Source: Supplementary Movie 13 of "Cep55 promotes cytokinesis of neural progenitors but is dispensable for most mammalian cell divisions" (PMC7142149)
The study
The authors ask whether the ESCRT machinery, which in mammalian cell lines is thought to cut the thin bridge joining two daughter cells (abscission), is needed for division in mice and in primary mouse cells. They remove its components and follow living cells.

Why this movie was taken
It is one of several example movies testing Chmp4 proteins, subunits of ESCRT-III. The cells are primary tail tip fibroblasts from Chmp4C-knockout mice, treated with pooled siRNAs against Chmp4B. Because such subunits might replace one another and mice have no Chmp4A gene, both remaining forms were targeted. Imaging is phase contrast, in a single panel, with no fluorescent marker; grey levels show cell shape and internal detail only. The arrow in the first frame marks the cell to follow; another arrow is added later. The printed clock runs from -10 to 80 min over 19 frames, so about 5 min apart; what time zero marks is not stated. Scale bar 20 µm.

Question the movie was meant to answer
What happens to the marked cell over time when it lacks Chmp4C and has been depleted of Chmp4B?

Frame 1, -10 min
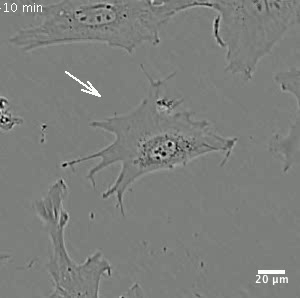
The marked cell is a primary tail fibroblast that lacks Chmp4C and has been treated to deplete Chmp4B, and in this frame it is still in interphase. Its nucleus holds four or five dense nucleoli, which normally break down as a cell enters mitosis, and dark granules, probably lysosomes, other vesicles and mitochondria, crowd around it. The cell is flat and adherent, with concave edges strung between tapering processes that are probably held at their tips by adhesions. Those edges could be ordinary for a sparse fibroblast or could be early retraction before mitotic rounding; one frame cannot tell.

When such a cell divides, it rounds up, segregates its chromosomes on a spindle, and an actomyosin ring pinches it down to a thin bridge packed with microtubules around a midbody. In mammalian cell lines, Chmp4 proteins are thought to polymerise into ESCRT-III filaments beside the midbody, constricting the membrane until the bridge is cut. Since mice have no Chmp4A, removing C and depleting B leaves little chance of substitution, although siRNA may spare some protein and phase contrast cannot show how much remains. The test is whether this cell can divide and separate its daughters, or whether they stay joined or fuse back together.

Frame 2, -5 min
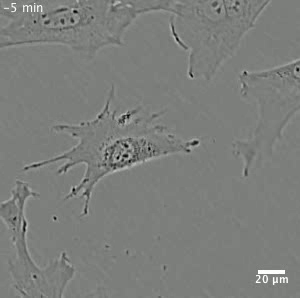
The marked cell is starting to pull in its margins, which tips the earlier ambiguity toward early mitotic rounding. Most process tips stay where they were on the substrate, including the long one and the opposite pointed end, while the forked extension on the far side has withdrawn its branches. Around the anchored tips the edges have drawn in, leaving thinner, beaded strands that resemble retraction fibres, and a brighter rim along the long smooth edge suggests the body is thickening. Probably adhesions are weakening while cortical actomyosin tension rises, as is known for fibroblasts entering mitosis.

Inside, the nucleoli have lost their crisp, round outlines and the nuclear border is harder to separate from the surrounding granules. This would fit prophase, with chromosomes condensing and nucleoli starting to disperse, although thickening or focus could also blur them. So far, Chmp4C loss and Chmp4B depletion have not visibly prevented this apparent preparation for division; abscission is not yet being tested.

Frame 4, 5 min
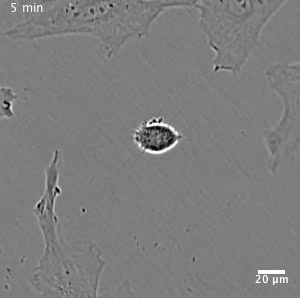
The marked cell has rounded up for mitosis, settling the earlier ambiguity. Most of the retraction was over by 0 min: a fibroblast spanning about 130 µm had become a teardrop with one stubby tail, and by 5 min that tail had shortened to leave a lemon-shaped body about 35 µm long. Its bright phase rim shows that it is now thick, and fine fibres still tether it to the substrate. Probably focal adhesions have disassembled while cortical actomyosin tension and internal pressure rise, making room for a spindle.

The dark beads around the margin at 0 min are fewer by 5 min, suggesting remnants of withdrawn processes or transient blebs being reabsorbed. Apoptotic shrinkage seems less likely, since blebbing is not spreading, and the neighbours remain flat, arguing against general detachment. Separate nucleoli and a nuclear border can no longer be made out, consistent with prometaphase, but no metaphase plate is evident. Mitotic entry is thus proceeding despite the Chmp4 treatment.

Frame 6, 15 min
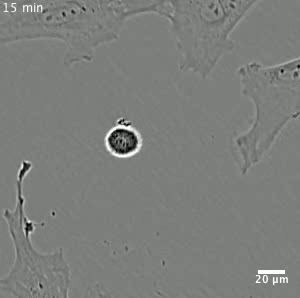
The marked cell finishes mitotic rounding and appears to be in prometaphase. The pointed end and most visible fibres at its margin were gone by 10 min, and by 15 min the lemon shape had become a near-sphere about 25 µm across. Probably the remaining attachments have weakened enough for even cortical tension to balance internal pressure, giving the spindle a compact, symmetrical space. Short dark rods now stand out in the cell's centre, where only coarse granules were visible before. They are probably condensed chromosomes gathering on the spindle, although vesicles could look similar without a DNA marker. They do not yet form a clear metaphase plate, and no furrow has started.

The beaded clump persists on the same side. A dark granular clump already sat on that margin at -10 and -5 min, so this is more likely attached material drawn in with the retracting edge than a set of transient blebs. Neighbouring fibroblasts stay spread while remodelling their edges. Rounding therefore completes despite the Chmp4 treatment, but abscission remains untested.

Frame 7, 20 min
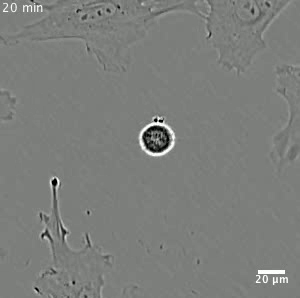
The marked cell is still held in mitosis, most likely in prometaphase. It has become slightly rounder at about the same width, suggesting that cortical tension and internal pressure remain balanced. Its apparent displacement is a shift of the whole field, debris included, so the cell has not migrated.

The dark rods in its centre have rearranged but still form no clear plate. Chromosomes are probably still attaching to spindle microtubules and congressing, and in other cells the spindle checkpoint delays anaphase until they are attached. A metaphase plate viewed end-on could also look scattered here. There is no elongation or furrow, and five more minutes of rounding is no sign of arrest.

The clump beside the cell has rearranged into two beads, as loosely attached material might. Nearby, an interphase fibroblast has pulled back a long process by roughly 14 µm, its tip becoming a bulb, probably as an adhesion released under actomyosin tension. Abscission remains untested.

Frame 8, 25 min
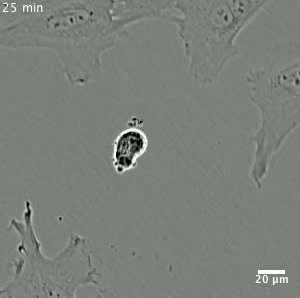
The marked cell has broken its symmetry, most likely by exiting metaphase and starting anaphase and cytokinesis. Allowing for another shift of the whole field, one side of the sphere has stayed put while the opposite side has extended by about 8 µm into a narrower lobe. A notch on one flank is probably an early, one-sided furrow, where RhoA-driven actomyosin is known to contract between separating chromosome sets. Dark material lies toward both ends around a paler middle, as segregated chromosomes might, but without a DNA marker this is tentative. No clear metaphase plate was seen, so it may have been brief or viewed end-on.

Small blebs stud the narrow lobe. In other dividing cells, polar blebs vent pressure raised by furrow contraction; early apoptosis could look similar, and two separating lobes would argue against it. The outside clump has loosened into smaller pieces, and the nearby fibroblast's process has shortened by about another 13 µm. Furrowing precedes abscission, so Chmp4 dependence remains untested.

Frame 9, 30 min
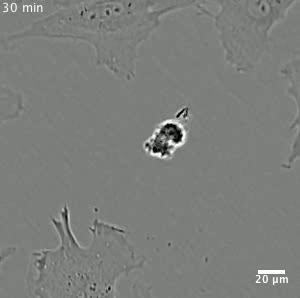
The marked cell is deepening its furrow, which strengthens the earlier reading of cytokinesis. The notch has become a bright cleft cutting several micrometres inward on the same flank, while the opposite flank is only weakly indented and dark cytoplasm still joins the lobes there. One-sided ingression is known in other animal cells when the contractile ring assembles or contracts unevenly. The cell has not lengthened much. Instead the narrow lobe has broadened, probably as contraction pushes cytoplasm toward the future daughters.

Blebbing continues mainly on that lobe, where the previous terminal bleb is gone and new ones protrude from the side. This turnover favours pressure release at a dividing cell's pole over early apoptosis, although the ragged outline keeps death possible. The outside clump has shifted about 8 µm and straightened into short rods, so it is not firmly anchored.

The neighbour has retracted its process another 9 µm or so while extending a ribbed edge nearby. No thin bridge exists yet, so abscission remains untested.

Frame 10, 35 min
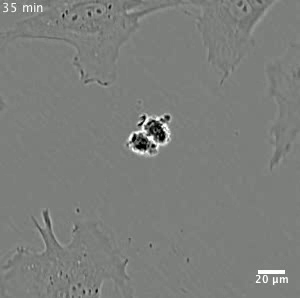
The marked cell has nearly completed furrow ingression, dividing its cytoplasm into two rounded daughters of similar size, each about 17-20 µm across. The bright cleft that was one-sided at 30 min now runs between them, and the opposite flank is deeply indented too, leaving at most a narrow connection near that side. Probably the actomyosin ring has compacted the spindle midzone microtubules there, but no bridge or midbody can be resolved, so cut and uncut daughters would look alike.

Blebs now stud both daughters, including one beside the cleft. This fits pressure release from two contracting cortices. Successful partition weakens, without excluding, early apoptosis. A curved rod beside the upper daughter may be the displaced outside clump.

Neighbours stay spread; two are advancing ruffled or pointed edges, and the earlier process retraction has almost stopped. Furrowing has therefore proceeded despite the Chmp4 treatment; what remains untested is whether the daughters separate or fuse back together.

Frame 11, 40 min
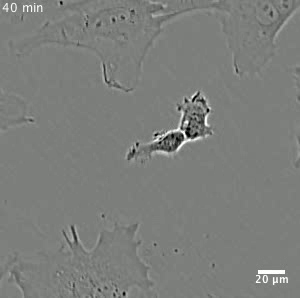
The two daughters are leaving mitosis and spreading back onto the substrate, a step that furrowing alone does not guarantee. In five minutes the rounded halves have flattened and lost much of their bright phase rim. One has become a tapered cell about 45 µm long, the other a blocky cell about 35 µm long. Their broad, ruffled fronts face away from each other, where round blebs stood before. Probably falling Cdk1 activity is letting adhesions reform while Rac-driven actin assembly replaces the contractile, blebbing cortex. This organised spreading makes early apoptosis unlikely.

The daughters still touch at a narrow junction, with a bright line between their bodies. A short intercellular bridge probably lies there, but neither it nor a midbody is resolved, so abscission cannot be judged. Opposed crawling should soon stretch any connection into view. The pale spot in the blocky daughter may be a vacuole or a gap beside the junction. Respreading has begun despite the Chmp4 treatment, with no sign of fusion.

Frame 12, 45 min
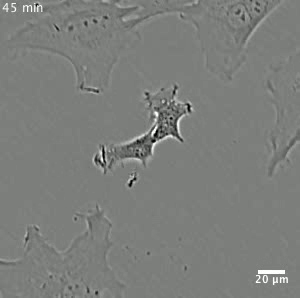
The two daughters are anchoring and flattening further, the upper one faster. Measured against fixed debris, the upper daughter's leading corners have advanced about 7-12 µm, and it now measures about 43 by 36 µm, with scalloped edges strung between pointed tips. That shape probably reflects new adhesions holding the tips while actomyosin pulls the margin between them inward. The lower daughter has gained only a few micrometres at its ruffled front, but its thick, rounded body has thinned. A few dark dots inside it could be reforming nucleoli, though no nuclear outline confirms this.

Opposed crawling has not yet drawn out a long bridge. The daughters meet at a small dark nodule beside a bright slit, where a midbody could sit, though overlapping margins would look similar. The pale spot noted at 40 min was probably part of this gap rather than a vacuole. The boundary between the bodies persists, so there is no sign of fusion, and abscission remains unresolved.

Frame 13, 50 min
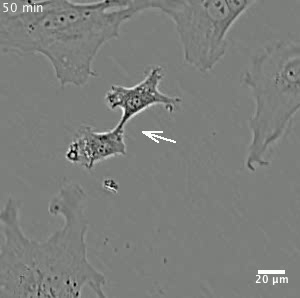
The two daughters are now crawling apart and drawing out the contact between them, the stretching anticipated at 40 min. Allowing for a shift of the whole field, the nuclear regions have moved from about 34 to 42 µm apart. The bright slit has opened, and the upper daughter tapers into a continuous dark strand, roughly 10 µm long, that reaches the lower one; the newly added arrow points toward it. Most of the strand is probably tapered cell body pulled out by traction. An intercellular bridge may lie within it, but no midbody is resolved, so an uncut bridge and two adhering, already separated cells would look alike here.

The upper daughter has withdrawn its spike beside the junction while extending a new lobe and longer processes, so protrusion is being redistributed. The lower one has broadened, with ring-like structures at its front, perhaps macropinosomes or folded ruffles. Dark spots within a paler area of the upper daughter strengthen the case for reforming nucleoli and nuclei. For now the cell bodies are moving apart, which by itself does not show that the bridge will be cut.

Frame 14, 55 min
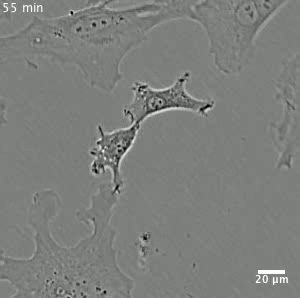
The two daughters stay joined while spreading sideways, so the crawling apart seen at 50 min has paused. Their nuclear regions remain about 42-43 µm apart because both have shifted in roughly the same direction, by about 6 µm in the upper daughter and 11 µm in the lower. The drawn-out strand has shortened to a neck a few micrometres wide with small dark nodules. One nodule could be the midbody, but folded membrane would look similar, so a cut is still undetectable.

The upper daughter keeps its two far processes in place, probably by adhesions, while pushing a thin lamella out beside the neck. The lower daughter has withdrawn its corner near the neck and lengthened the opposite process by about 13 µm, to the edge of a neighbour. One smooth concave margin now runs along both cells through the neck, probably under shared tension.

The upper daughter's nucleus now has a clear border around its nucleoli, supporting nuclear reassembly and G1 entry despite the Chmp4 treatment. Neither daughter shows signs of fusion.

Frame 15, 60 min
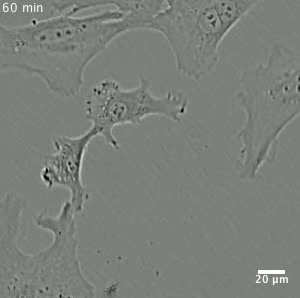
The two daughters pull apart again after the pause at 55 min, and the lower one does nearly all the moving. Allowing for a field shift, the upper nucleus has stayed put while the lower has travelled about 11 µm, widening their separation from about 43 to 54 µm. Its ruffled front and far process have also advanced, so traction there is probably dragging its rear into a long taper toward the sister.

The upper daughter is spreading instead: its halo has faded, the lamella beside the neck has expanded into a broad, granule-edged sheet, and a new process breaks the smooth concave margin near the neck. In the lower daughter, nucleoli now sit inside a clearer nuclear outline, so both daughters appear to be rebuilding nuclei.

The neck is flatter and wider, about 5-6 µm. That could be overlapping lamellae or a tapered rear, though a widening cytoplasmic connection is not excluded. Nuclei moving apart weigh against fusion, but no midbody or cut can be resolved, so abscission remains unsettled.

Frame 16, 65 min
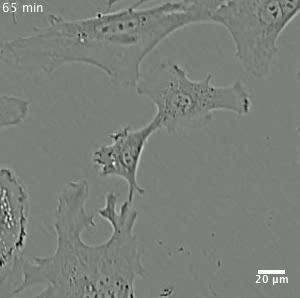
The two daughters keep moving apart while joined, and both now look increasingly like interphase fibroblasts. After correcting for a large field shift, their nuclei have gone from about 54 to 57 µm apart, with each moving a few micrometres. The upper daughter has flattened most: its granule-studded sheet has become a smooth lamella advanced by roughly 8 µm, while its far tip stays anchored. The process it put out beside the neck is gone, and a faint thin sheet lies there instead, so it probably retracted or was absorbed into spreading membrane.

The lower daughter's dense ruffle has opened into a scalloped front about 7 µm further on, probably driven by actin assembly, while its opposite process has thinned and forked. The neighbour it touched now has several separate fingers there; contact-triggered retraction is one possible cause.

The neck remains about 5 µm wide, as the lower daughter's taper runs into the upper lamella. No midbody or cut can be resolved, so continuity and overlap still look alike. There is no sign of the nuclei coming back together.

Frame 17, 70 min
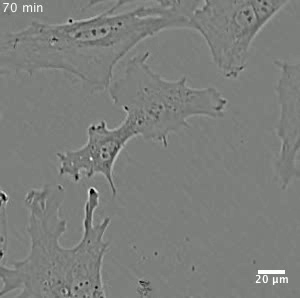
The two daughters have reversed course: their nuclei are approaching for the first time since the paused separation resumed. After correcting for a field shift, the spacing has fallen from about 57 to 50 µm. The lower nucleus has done nearly all of this, moving 7-8 µm, while the upper one has barely shifted. The neck has widened from about 5 to 11-12 µm and now contains granules, with no visible boundary across it. This weakens my earlier argument against fusion. An uncut bridge may be reopening into shared cytoplasm, as a failure of abscission would allow; overlapping, already separated cells remain possible, since phase contrast cannot show membrane continuity.

Wholesale retraction does not explain the approach. The lower daughter's front has advanced about 7 µm, and the upper daughter's broad lobe about 12 µm, while its far tip has held. Probably tension has drawn the lower cell body toward the neck as its edge spread. The lower daughter's fork has lost one branch, leaving a gap to the neighbour, so that contact is not holding it. Its nucleus, with two crisp nucleoli, looks interphase.

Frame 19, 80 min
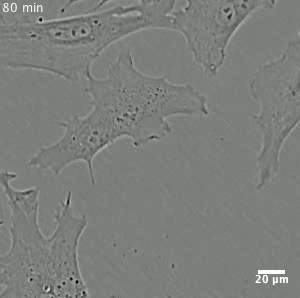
The two daughters have most likely fused back into one cell, reversing cytokinesis after a nearly complete furrow. Their connection widens from about 11 µm to about 22 µm by 75 min and 25 µm by 80 min, while the dark knob beside the neck disappears. Granular cytoplasm now runs through a broad shared body with no visible boundary.

An uncut bridge was probably pulled open as its margins relaxed and spread. Corrected for field shift, the lower nucleus moves about 12 µm, mostly toward the upper daughter, while its front creeps several micrometres the other way and smooths into a lamella. Membrane overlap cannot be strictly excluded, and granules hide the upper nucleus, so binucleation is probable rather than seen.

The block lies after mitotic entry and furrowing, at the step where the bridge should be kept narrow and cut. Whether Chmp4 loss caused it is open: this movie reports no protein level, and in the study's companion movie another Chmp4C-knockout fibroblast given Chmp4B siRNA thinned its bridge and separated. Reviewed work likewise holds that ESCRT-III-depleted fibroblasts can divide, possibly by pulling the bridge apart (PMC9730121).

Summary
This Chmp4C-knockout, Chmp4B-siRNA fibroblast entered mitosis, furrowed, respread as two daughters, then apparently became one cell again. From -10 to 5 min it withdrew its processes, probably as adhesions disassembled and cortical tension rose. It was nearly spherical at 15-20 min, with probable condensed chromosomes but no clear metaphase plate. A furrow cut in from one flank at 25 min and had almost divided the cytoplasm by 35 min, probably by actomyosin ring contraction, while the daughters blebbed.

From 40 min the daughters flattened and put out ruffled fronts facing away from each other. Nuclear outlines and nucleoli returned at 55-60 min, consistent with mitotic exit. The nuclei moved up to about 57 µm apart by 65 min, but a neck always joined the cells. From 65 min the lower nucleus moved back toward the neck, which widened to about 11 µm at 70 min and 25 µm at 80 min, ending in one broad granular body. An uncut bridge probably reopened.

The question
The marked cell enters mitosis and furrows, but its daughters fail to stay separate and most likely fuse into one, probably binucleate cell. The movie answers clearly for cell shape: the two bodies at 35-40 min, the narrow neck at 55 min and the shared body at 70-80 min show it. It answers only partly for abscission, because no midbody or membrane continuity can be resolved here and granules hide the upper nucleus at 80 min. It cannot assign the failure to Chmp4 loss. In the companion movies a control-siRNA Chmp4C-knockout cell separated, but so did another cell given the same Chmp4B siRNAs. No protein level is shown, so incomplete depletion in the dividing cell, off-target effects or spontaneous failure here remain possible. Reviewed work holds that ESCRT-III-depleted fibroblasts can divide (PMC9730121).

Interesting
First, the connection reopened within 35-45 min of near-complete furrowing. The two companion cells parted about 30-35 min (Chmp4B siRNA) and 75 min (control siRNA) after theirs, so this one failed within the normal window. Both had drawn out a bridge about 3 µm wide and 20-45 µm long; here the strand reached only about 10 µm before it shortened and broadened. Too little sustained pulling, or a bridge too weak to stay narrow, could explain this; mechanical rupture by migrating daughters has been proposed for fibroblasts (PMC9730121). I am moderately unsure, with one cell of each kind. Comparing bridge length, width and traction with outcome in many cells, with Chmp4B re-expression, would test it.

Second, no clear metaphase plate appeared, so chromatin trapped in the bridge could have caused regression. Chmp4C itself acts in the checkpoint that delays abscission over trapped chromatin, and poor stabilisation of the bridge can let the furrow regress (PMC8699595). This is speculative. A live H2B marker and LAP2β staining for bridges would test it, and would also confirm binucleation.

Third, the furrow was strongly one-sided. Uneven contractility might leave a poorly anchored bridge, although asymmetric furrows can complete normally. The blebbing is less telling, since the control-siRNA cell also blebbed while furrowing and still divided. The asymmetry is clear; its link to failure is a guess. Imaging myosin II and RhoA activity in many control and depleted cells, then comparing asymmetry with outcome, would test it.

